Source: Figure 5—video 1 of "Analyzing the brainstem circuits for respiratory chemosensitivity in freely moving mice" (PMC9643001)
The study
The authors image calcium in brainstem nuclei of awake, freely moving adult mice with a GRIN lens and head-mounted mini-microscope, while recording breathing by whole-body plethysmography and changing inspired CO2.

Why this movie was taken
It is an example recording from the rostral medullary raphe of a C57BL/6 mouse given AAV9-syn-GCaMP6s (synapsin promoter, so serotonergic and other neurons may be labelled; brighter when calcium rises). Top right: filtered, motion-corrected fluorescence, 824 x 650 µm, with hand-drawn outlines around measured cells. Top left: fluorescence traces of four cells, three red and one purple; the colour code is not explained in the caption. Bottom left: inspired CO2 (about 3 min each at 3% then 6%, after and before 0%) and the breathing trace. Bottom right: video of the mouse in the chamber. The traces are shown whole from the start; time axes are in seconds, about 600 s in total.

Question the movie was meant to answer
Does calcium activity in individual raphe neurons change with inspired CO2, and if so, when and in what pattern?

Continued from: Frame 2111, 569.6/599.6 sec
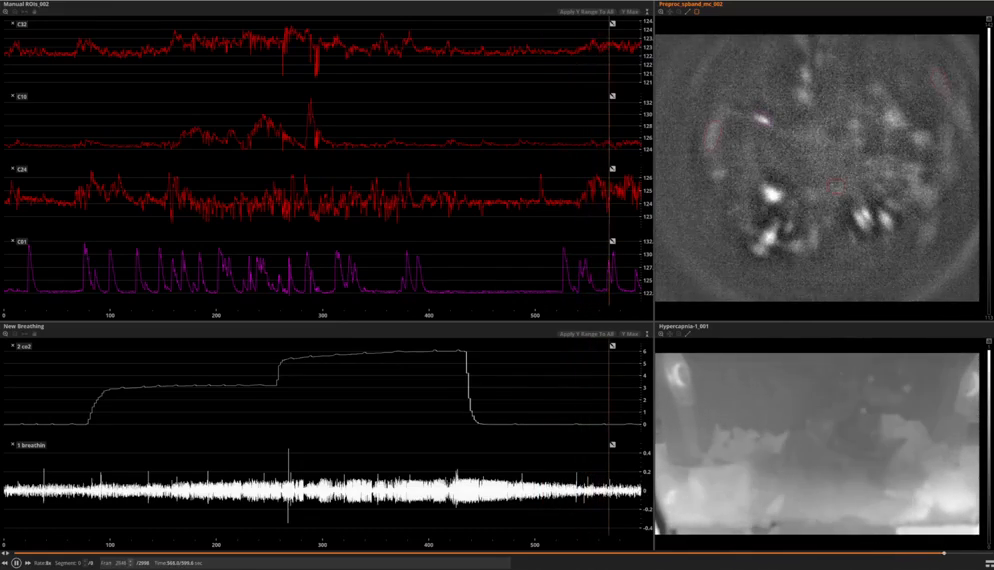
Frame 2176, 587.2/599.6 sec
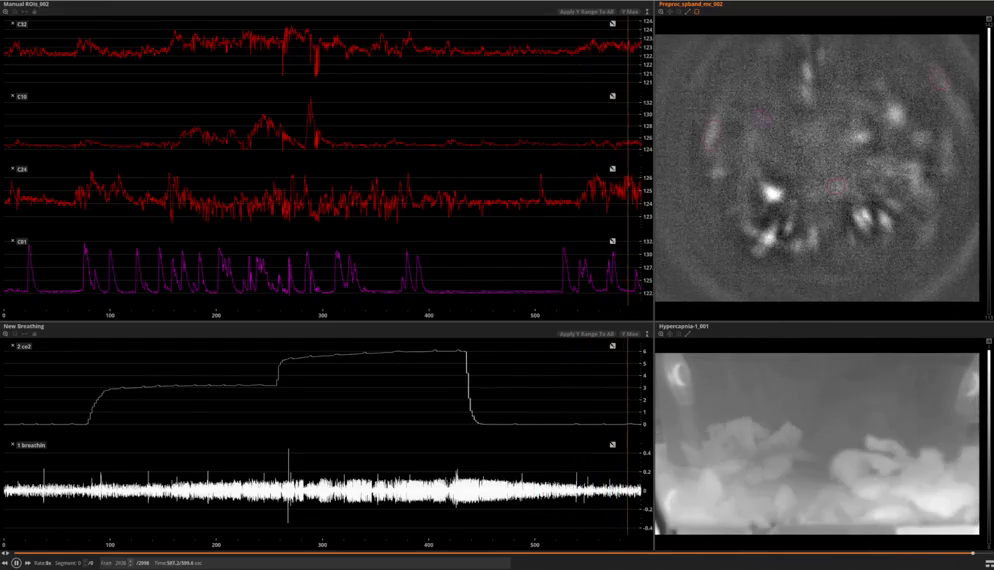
C01 fires a second, larger burst and then falls silent while the mouse stays active, so its rhythm is not a simple readout of movement. Its soma dims by about 571 s, so the first calcium load was clearing, and then soma and process flare together around 572–574 s. A second load so soon probably reflects renewed spiking. The glow is fading by about 576 s and gone by 579 s. C01 stays dark as the bedding is heaped up at 584–587 s, so movement alone is not sufficient to fire it. Intrinsic bursting or intermittent synaptic input could set the pauses.

Several unoutlined somata dim around 575–579 s, then brighten by about 580–581 s, before the largest bedding change. One near the midline brightens most from about 580 s and peaks near 585 s, while C01 is silent. This could be a shared arousal input that C01 does not receive, though a brief focal shift could add to it. C24 keeps fluctuating at a raised level and C32 stays modestly elevated, while C10 remains flat. With inspired CO2 at zero and breathing still small, behavioural state explains C24 and C32 better than chemoreflex drive.

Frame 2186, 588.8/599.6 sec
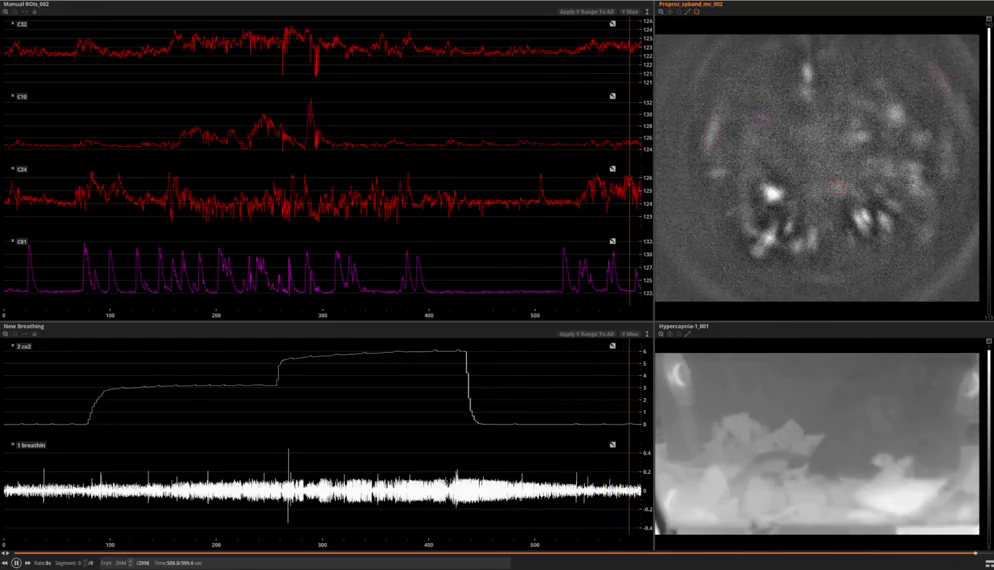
The raphe neurons hold their current pattern through another bout of movement. The mouse probably rearranges the bedding early in this 1.6 s interval, since the heap changes sharply and then stays still, yet C01's soma and process remain dark and its trace flat. This supports the earlier reading that movement alone does not trigger its bursts, although so short a window cannot exclude a delayed effect.

The clustered unoutlined somata stay bright in nearly the same places. Their calcium probably reflects a lasting aroused state rather than each movement, but GCaMP6s decays too slowly to reveal a brief pause in firing. Small differences in sharpness and brightness among them are more likely focus than new activity.

C10 stays at baseline, while C24 and C32 remain modestly raised with no distinct new response. Inspired CO2 is still zero and breathing small, so chemoreflex drive has not changed.

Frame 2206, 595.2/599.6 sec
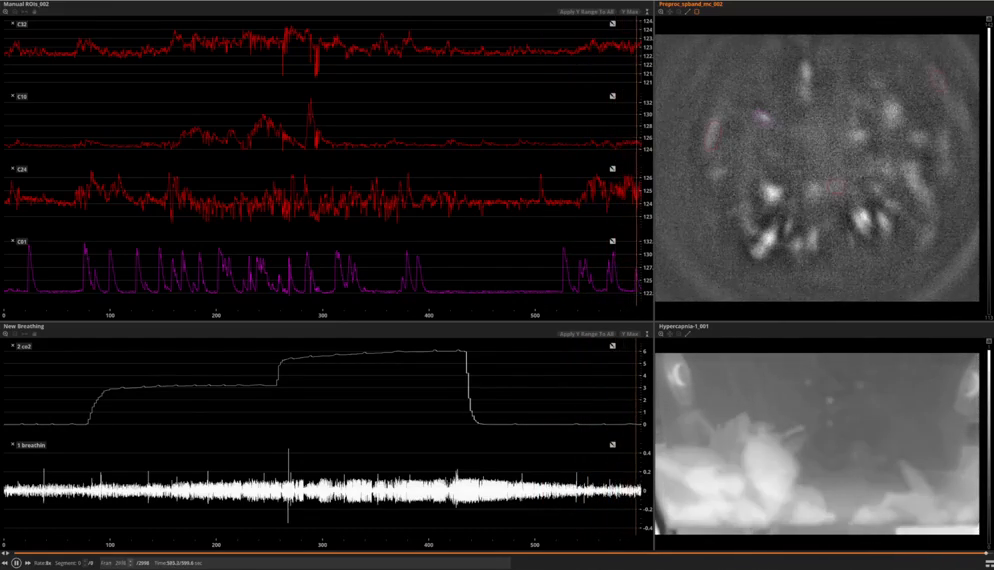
C01 starts another burst in room air, about 20 s after its last one. Its soma and thin process stay dark until roughly 593 s, although the bedding is moved several times, then light up together by 595 s. Its trace rises at the same moment, to a smaller peak than most earlier bursts; fewer spikes, different spike timing or a slight focus change could each explain that. The bedding is heaped up afresh around this onset, so delayed or intermittent arousal input could have helped. But the repeated spacing of about 20–25 s, with movements in between that evoke nothing, fits intrinsic bursting or rhythmic synaptic input gated by behavioural state. This tempo resembles that early in 3% CO2, so inspired CO2 is not required for it in an active mouse.

The clustered unoutlined somata stay bright, one dimming slightly, perhaps through focus, while a small midline one brightens with C01. C24 and C32 remain modestly raised and C10 flat, with inspired CO2 at zero and breathing small. Of the four, only C10 has risen substantially during CO2 exposure alone, and even it did not follow the gas level; C32 also rose in room air, but less than under CO2.

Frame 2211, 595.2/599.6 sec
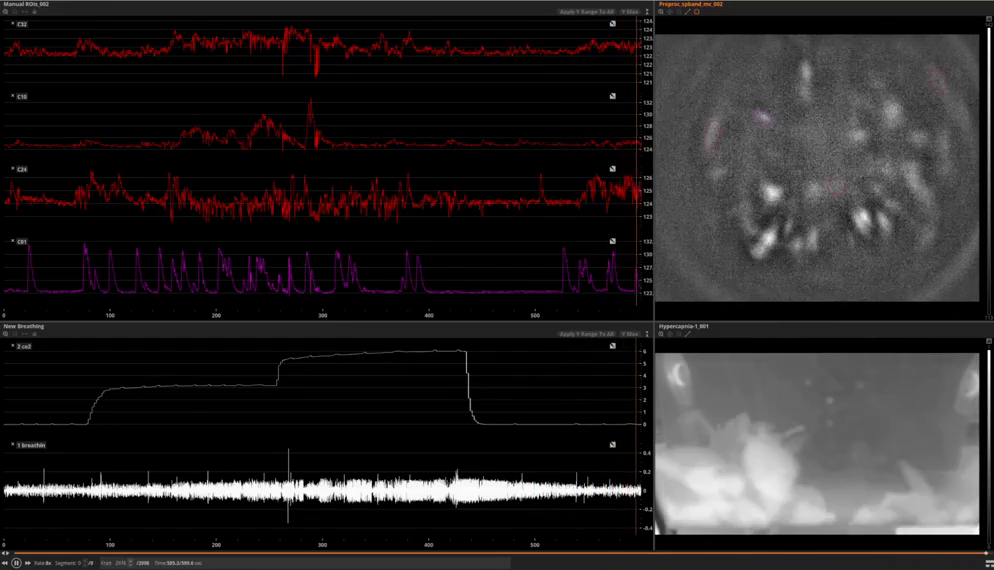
No biological time passes here. The clock stays at 595.2 s, and the somata, breathing trace and bedding are unchanged, so C01's lit soma and thin process are the same moment of its burst, not evidence that it keeps firing. This pair therefore cannot show how long the burst lasts or whether other neurons join it.

The answer so far is unchanged. C01 bursts both with and without CO2, most in the 3% step, and pauses through late 6% CO2. C10 rises mainly in late 3% and early 6% CO2, then fades while CO2 stays high. C24 and C32 also rise in room air around movement, although C32 was highest under CO2. One trial cannot separate CO2 sensitivity from behavioural state.

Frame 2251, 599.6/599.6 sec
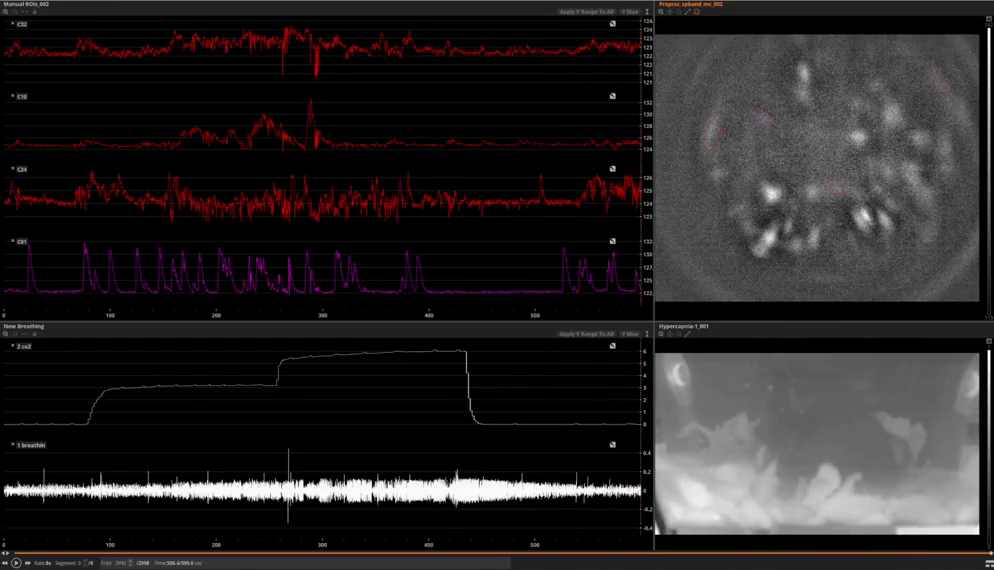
C01 ends its last burst within about three seconds. Its soma dims back close to background and its thin process disappears, while neighbouring somata stay bright, so the loss is hard to blame on a general focal change. So quick a fall, given how slowly GCaMP6s decays, fits a short spike run that stopped soon after 595 s. The mouse rearranges the bedding again as C01 fades, another sign that movement does not hold this cell on.

Several unoutlined somata on one side look rounder and sharper after the movement, probably from a small focal shift, though added calcium is possible. Inspired CO2 remains zero and breathing small. The tissue and chamber then freeze together as playback stops at about 598 s, so that stillness is not the mouse resting.

The recording ends with C01 still bursting intermittently in room air, C24 and C32 modestly raised and C10 flat, supporting diverse, state-influenced activity over a uniform CO2 response.

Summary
The medullary raphe mixes neurons that can be influenced by CO2, arousal and movement, and projects to respiratory and autonomic circuits. In room air, C01 fired transients near 24 and 76 s, and C24 and C32 rose from about 68 s as the mouse moved, before the CO2 reading climbed at 79 s. During 3% CO2, C24 stayed raised to about 115 s in a quiet mouse, and C01 burst every 20–25 s, later every 10–20 s. C32 rose at 155–160 s and C10 from about 165 s, peaking near 180 and 245 s; both stayed active after movement subsided. At the 6% step (258 s) breathing deepened and C32 reached its maximum (265–287 s). Most cells flared at 283–286 s, and C10 spiked at 286–290 s as the tissue shifted, then fell to baseline by about 310 s. C01 stopped after about 390 s. The mouse became still near 428 s and CO2 reached zero by 450 s; breathing shrank over more than a minute. C01 resumed at 526 s in the still mouse, and C24 and C32 rose again from about 540 s with movement. Individual raphe neurons thus behaved differently, with state probably contributing.

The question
The movie answers this partly. Calcium in individual neurons changes during CO2 exposure, but none of the four cells tracks the gas level. C10 is the best candidate: flat in room air at 6.6 and 528.0 s and during late movement, raised from 165 s in a fairly quiet mouse, yet near baseline through most of 6%. C32 is highest from late 3% into early 6%, but also modestly raised at 587.2 s without CO2. C24 rises in movement bouts, though its early elevation outlasted one. C01 is active for about half of the 3% step and a third of the 6% step, is dark through the quiet recovery and bursts again in room air. In a neighbouring nucleus, cells most active at 3%, quiet afterwards and often rebounding are called excited adapting (PMC10773801); C01 and C10 fit this loosely. One trial with movement, focal shifts and a CO2 reading that may lag the inflow cannot establish causation.

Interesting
1. C01 fell silent for about 130 s, from late 6% CO2 until breathing neared baseline, and resumed before any visible movement. Strong or lingering hypercapnia might inhibit it, perhaps through local GABA. The pause is clear, but its cause is uncertain, since quiet behaviour overlaps most of it. Repeated CO2 trials with scored behaviour, then local GABA-A blockade, would test this.

2. C10's activity built up late, while movement was low, and collapsed while CO2 stayed high. It could adapt, or need both CO2 and a particular state. Confidence is moderate for the rise: the study's GFP control, from another nucleus, shows mainly downward deflections rather than comparable sustained rises. It is low for the 286–290 s spike, because the tissue shifted. Long single-level and reversed-order CO2 steps, with a calcium-independent reference fluorophore, would help.

3. Several unoutlined somata quietened whenever the mouse seemed still, even before the CO2 reading fell, and brightened around movement; C24 often did the same. C01 burst at roughly 20–25 s intervals through late movements that evoked nothing. This suggests separate arousal-linked and intermittently bursting populations. Confidence is moderate. Recording EEG, EMG and head motion alongside calcium in *Pet1*- or *Vgat*-Cre mice would test this and identify transmitter types.

